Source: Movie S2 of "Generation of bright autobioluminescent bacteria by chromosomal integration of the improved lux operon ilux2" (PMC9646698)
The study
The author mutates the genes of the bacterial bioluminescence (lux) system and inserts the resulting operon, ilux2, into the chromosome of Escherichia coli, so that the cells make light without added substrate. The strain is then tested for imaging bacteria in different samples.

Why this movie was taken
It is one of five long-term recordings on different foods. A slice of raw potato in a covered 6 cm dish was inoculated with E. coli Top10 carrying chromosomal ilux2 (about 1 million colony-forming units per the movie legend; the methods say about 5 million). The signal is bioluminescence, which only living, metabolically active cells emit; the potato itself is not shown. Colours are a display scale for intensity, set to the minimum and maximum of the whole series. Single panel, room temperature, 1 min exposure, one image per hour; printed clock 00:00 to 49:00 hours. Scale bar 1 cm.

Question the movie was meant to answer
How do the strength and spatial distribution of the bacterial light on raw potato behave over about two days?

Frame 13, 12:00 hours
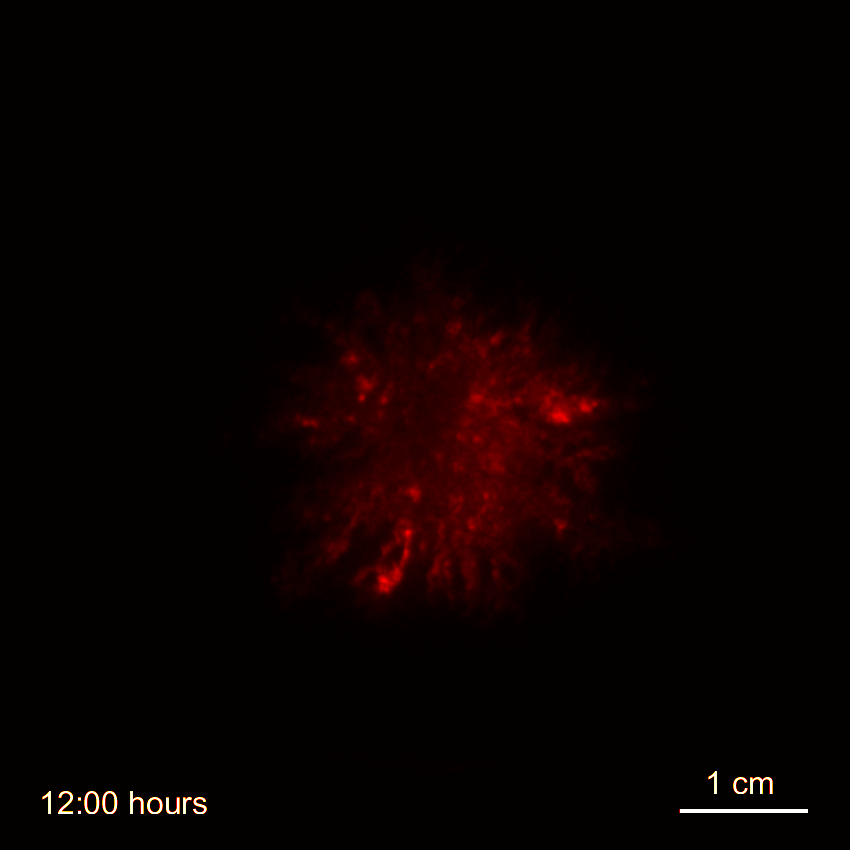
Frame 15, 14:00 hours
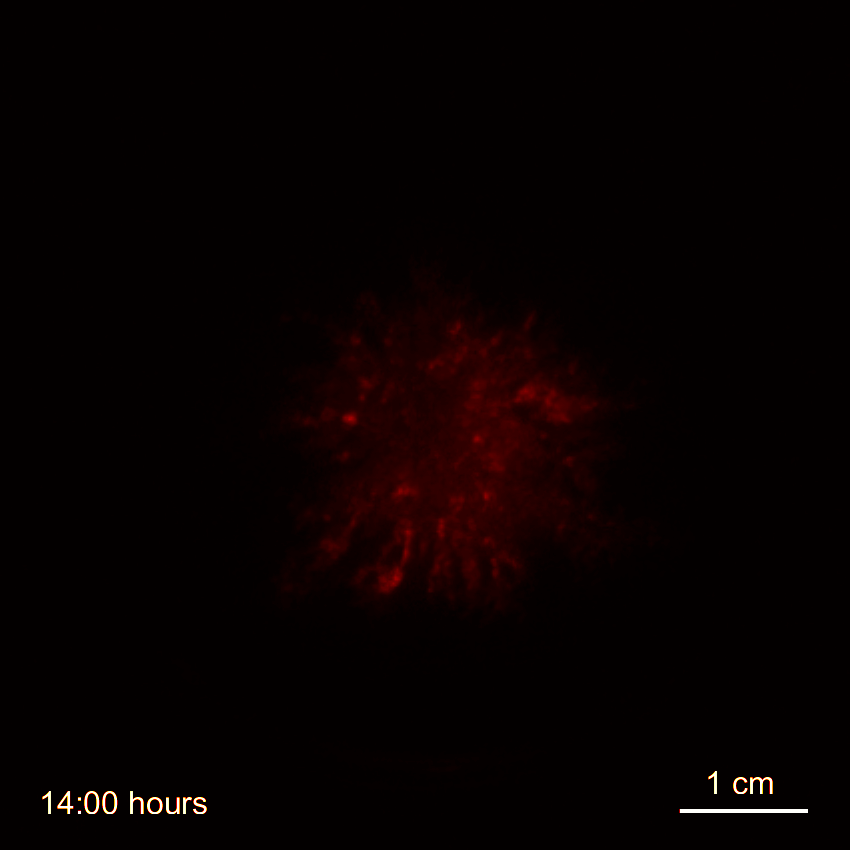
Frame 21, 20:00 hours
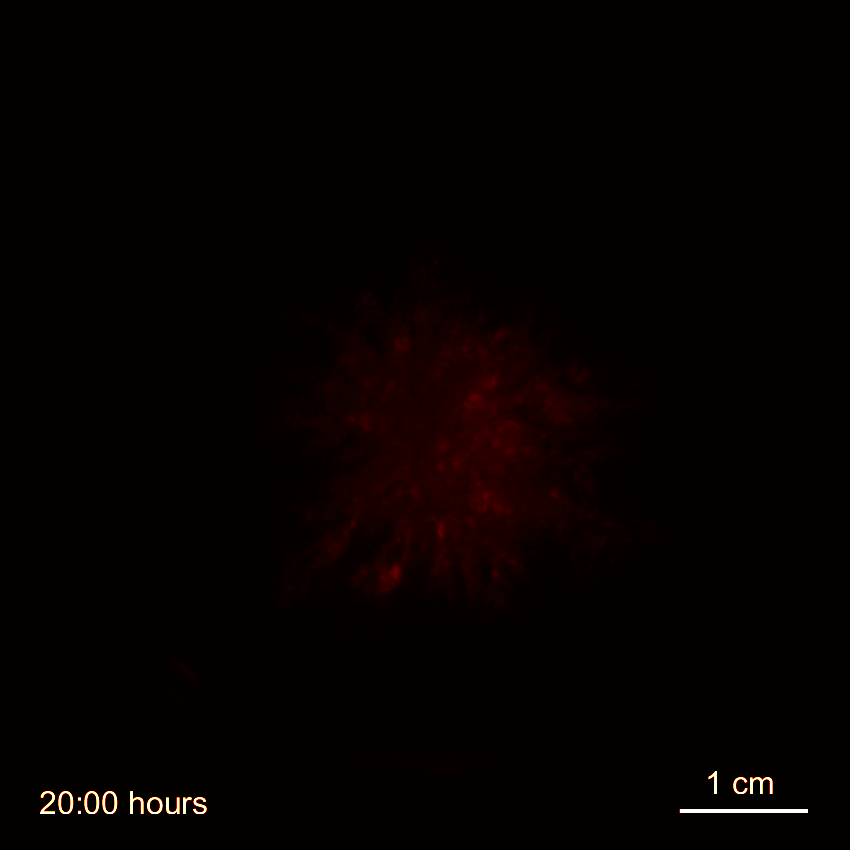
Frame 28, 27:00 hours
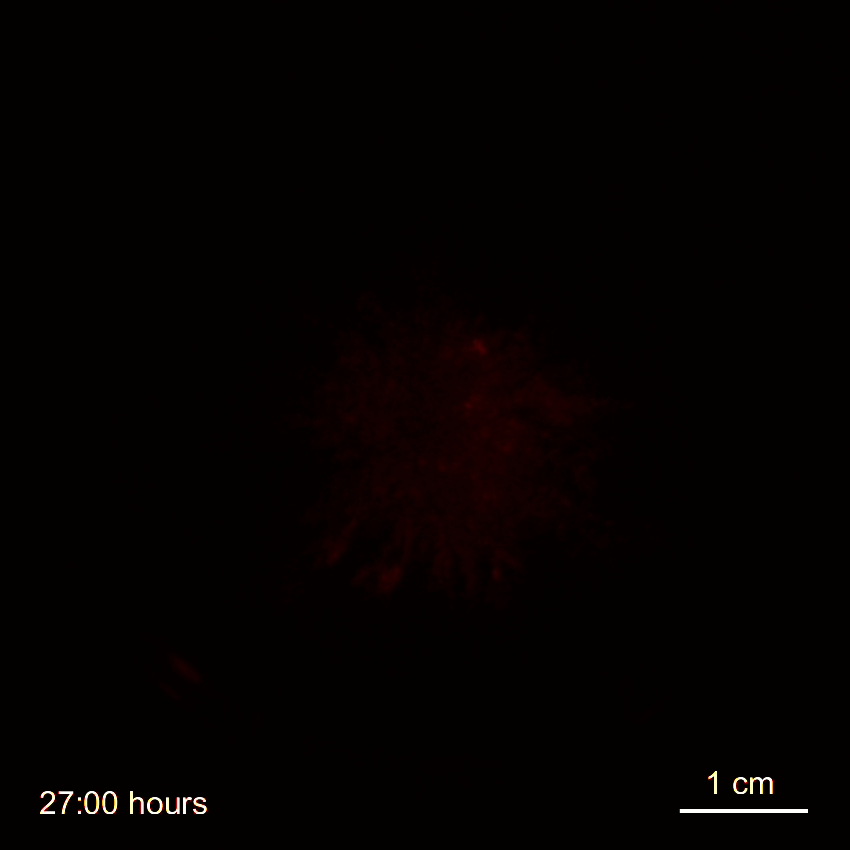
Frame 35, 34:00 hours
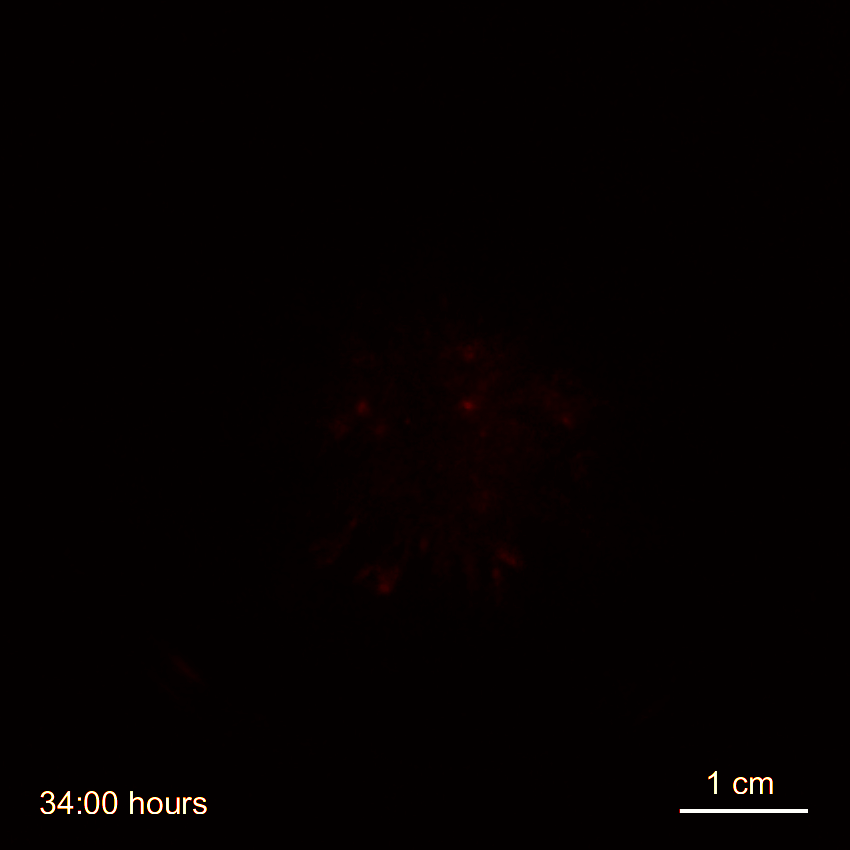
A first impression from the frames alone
Microcolonies flare and dim out of step during the general decline. Seen: foci rise within one hourly image and often fade in one to three hours, for example two pockets in the brightest finger at 15:00-16:00, an interior site at 19:00, the upper fringe at 26:00, and an interior site at 44:00. They do not travel. Established: division cannot make light rise and then halve within an hour or two, whereas luciferase output responds quickly to oxygen, reduced flavin and aldehyde. Inference: dim cells are alive and are briefly re-supplied, perhaps by single potato cells collapsing and leaking sap, by gas bubbles or film rupture admitting air, or by local switching to another carbon source. Hourly images may miss faster pulses.

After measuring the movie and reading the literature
Glowing bacteria on potato flicker patch by patch
As light from engineered E. coli on one slice of raw potato fades over two days, 106 local pulses were counted in which a patch about a millimetre wide typically doubles in brightness where it is and dims again within one to three hours; the source paper already reports such shifting bright spots, and the cause is untested.

What cannot be tested comes first: there is no count of cells, no oxygen or nutrient reading and no killed-tissue control, and there is one raw potato slice. The cause of the pulses is therefore inferred.

What is seen is solid. The patch peaks at 08:00 and falls to 3% by 49:00, yet small areas keep brightening and dimming. I counted 106 pulses at 82 sites after frame 12. The dark part of the frames gave none, and neither did three null movies built from the same decline with added noise. The count depends on the threshold: 59 pulses at twofold and 14 at threefold. A typical pulse doubles the local light and is 1-2 h wide. The first reader's examples are all there, the upper-fringe one weakly. Pulses are unrelated beyond about 4 mm, and foci barely move by a method that recovers injected motion.

Optics deserve respect under a lid, since wall glints change with time. Still, 73 of 106 pulses both add net light and outshine everything nearby an hour earlier; 14 add no net light and could be redistribution.

The first reader's argument from growth rate needs narrowing. Only 35 of 106 pulses rise faster than the 99th percentile of this dish's own growth phase, and only 7 of 61 from brighter baselines. The rise alone seldom excludes growth; it is the quick fall, to a median 0.62 in an hour, that growth cannot give, though death or starvation could. Repeats at the same site occur, twice in the brightest finger, but across the movie they are barely above chance.

A change in light per cell, through a local gain of food or air, remains the best guess at about 65%. Mashed potato shows no pulses, although injected threefold ones are recovered 42 of 44 times. That fits a role for intact tissue but does not prove it, because texture, density and exposure differ. Flares measured at 0.58-1.06 mm are larger than single tuber cells, so one collapsing cell is a doubtful source. E. coli light can also peak repeatedly as carbon sources run out (PMC9496673).

The author already wrote that on potato numerous bright spots appeared and changed position, and suggested nutrient from breakdown of potato cells. Figure 8b has only 6 h steps, and the supplement adds only captions. What is left is a refinement: the sites are mostly fixed and light in turn. The observation is confirmed, the interpretation partly supported, and the novelty small.

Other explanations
1. Noise, cosmic rays, display rescaling: under 2%. Zero events in empty area and in null movies; foci many pixels wide over 1-3 h.
2. Surface or lid optics (droplets, wetting, bubble altering light escape): about 15%. For: dish-wall glints change over time (lower-left streak peaks at frame 26, bottom arc at frame 19), 14 of 106 events add no net light, and 27 of 106 do not clearly outshine their earlier surroundings. Against: 73 of 106 pass both tests; 5-fold cases are hard to explain by escape. Not directly testable without a transmitted or reference image.
3. Local growth, then death or starvation: about 10%. For: most rises are within the growth-phase rate. Against: the finger at 18:00-24:00 doubles twice within 5 h, falling between, and culture-wide light is falling.
4. Cells moving laterally into spots: about 5%. Tracks hardly move, but movement in depth is invisible.
5. Other or unknown: about 3%.

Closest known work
Nearest: PMC9646698 (source, opened), same spots and a nutrient/cell-breakdown guess. Left as new: only the timing and fixed-site description, from one slice.
PMC9496673 (opened): constitutive E. coli lux in liquid gives successive light peaks set by carbon supply; same principle (light follows metabolism), no spatial pulses.
PMC8169731 (opened, passages): bioluminescent E. coli on cut cucumber, brighter on vascular and placental tissue, declining in storage; no local pulses in the passages read.
PMC5990789 (opened, passages): irregular merging-emerging light patterns of lux E. coli in liquid wells, ascribed to moving oscillating cells; here foci mostly stay.
PMC8614114, PMC8667384, PMC8761306 (abstracts only, not opened): lux imaging of bacteria, mostly in plants; no such pulses in the text shown.

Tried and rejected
Recurrence at the same site: 20 of 82 sites have two or more events, but close pairs are only marginally above chance (18 v 11.6, 95th percentile 17.1), so dropped from the claim. 'Faster than growth': true for 35 of 106, but 7 of 61 at brighter baselines, so narrowed. Neighbour triggering: 12 v 8.4 close pairs, p=0.12, not shown. Travelling foci: none on average. Lag-1 correlation is slightly flat-topped (0.16, 0.18, 0.15 at 2-4, 4-8, 8-12 px), which may be sub-millimetre spread or noise plus detrending; not claimed. Detector hits in frames 7-11 are the general peak and were dropped. Cucumber's zero is weak: injected 2-fold pulses recovered 5 of 21, 3-fold 19 of 27. Milk mixes and is no control.

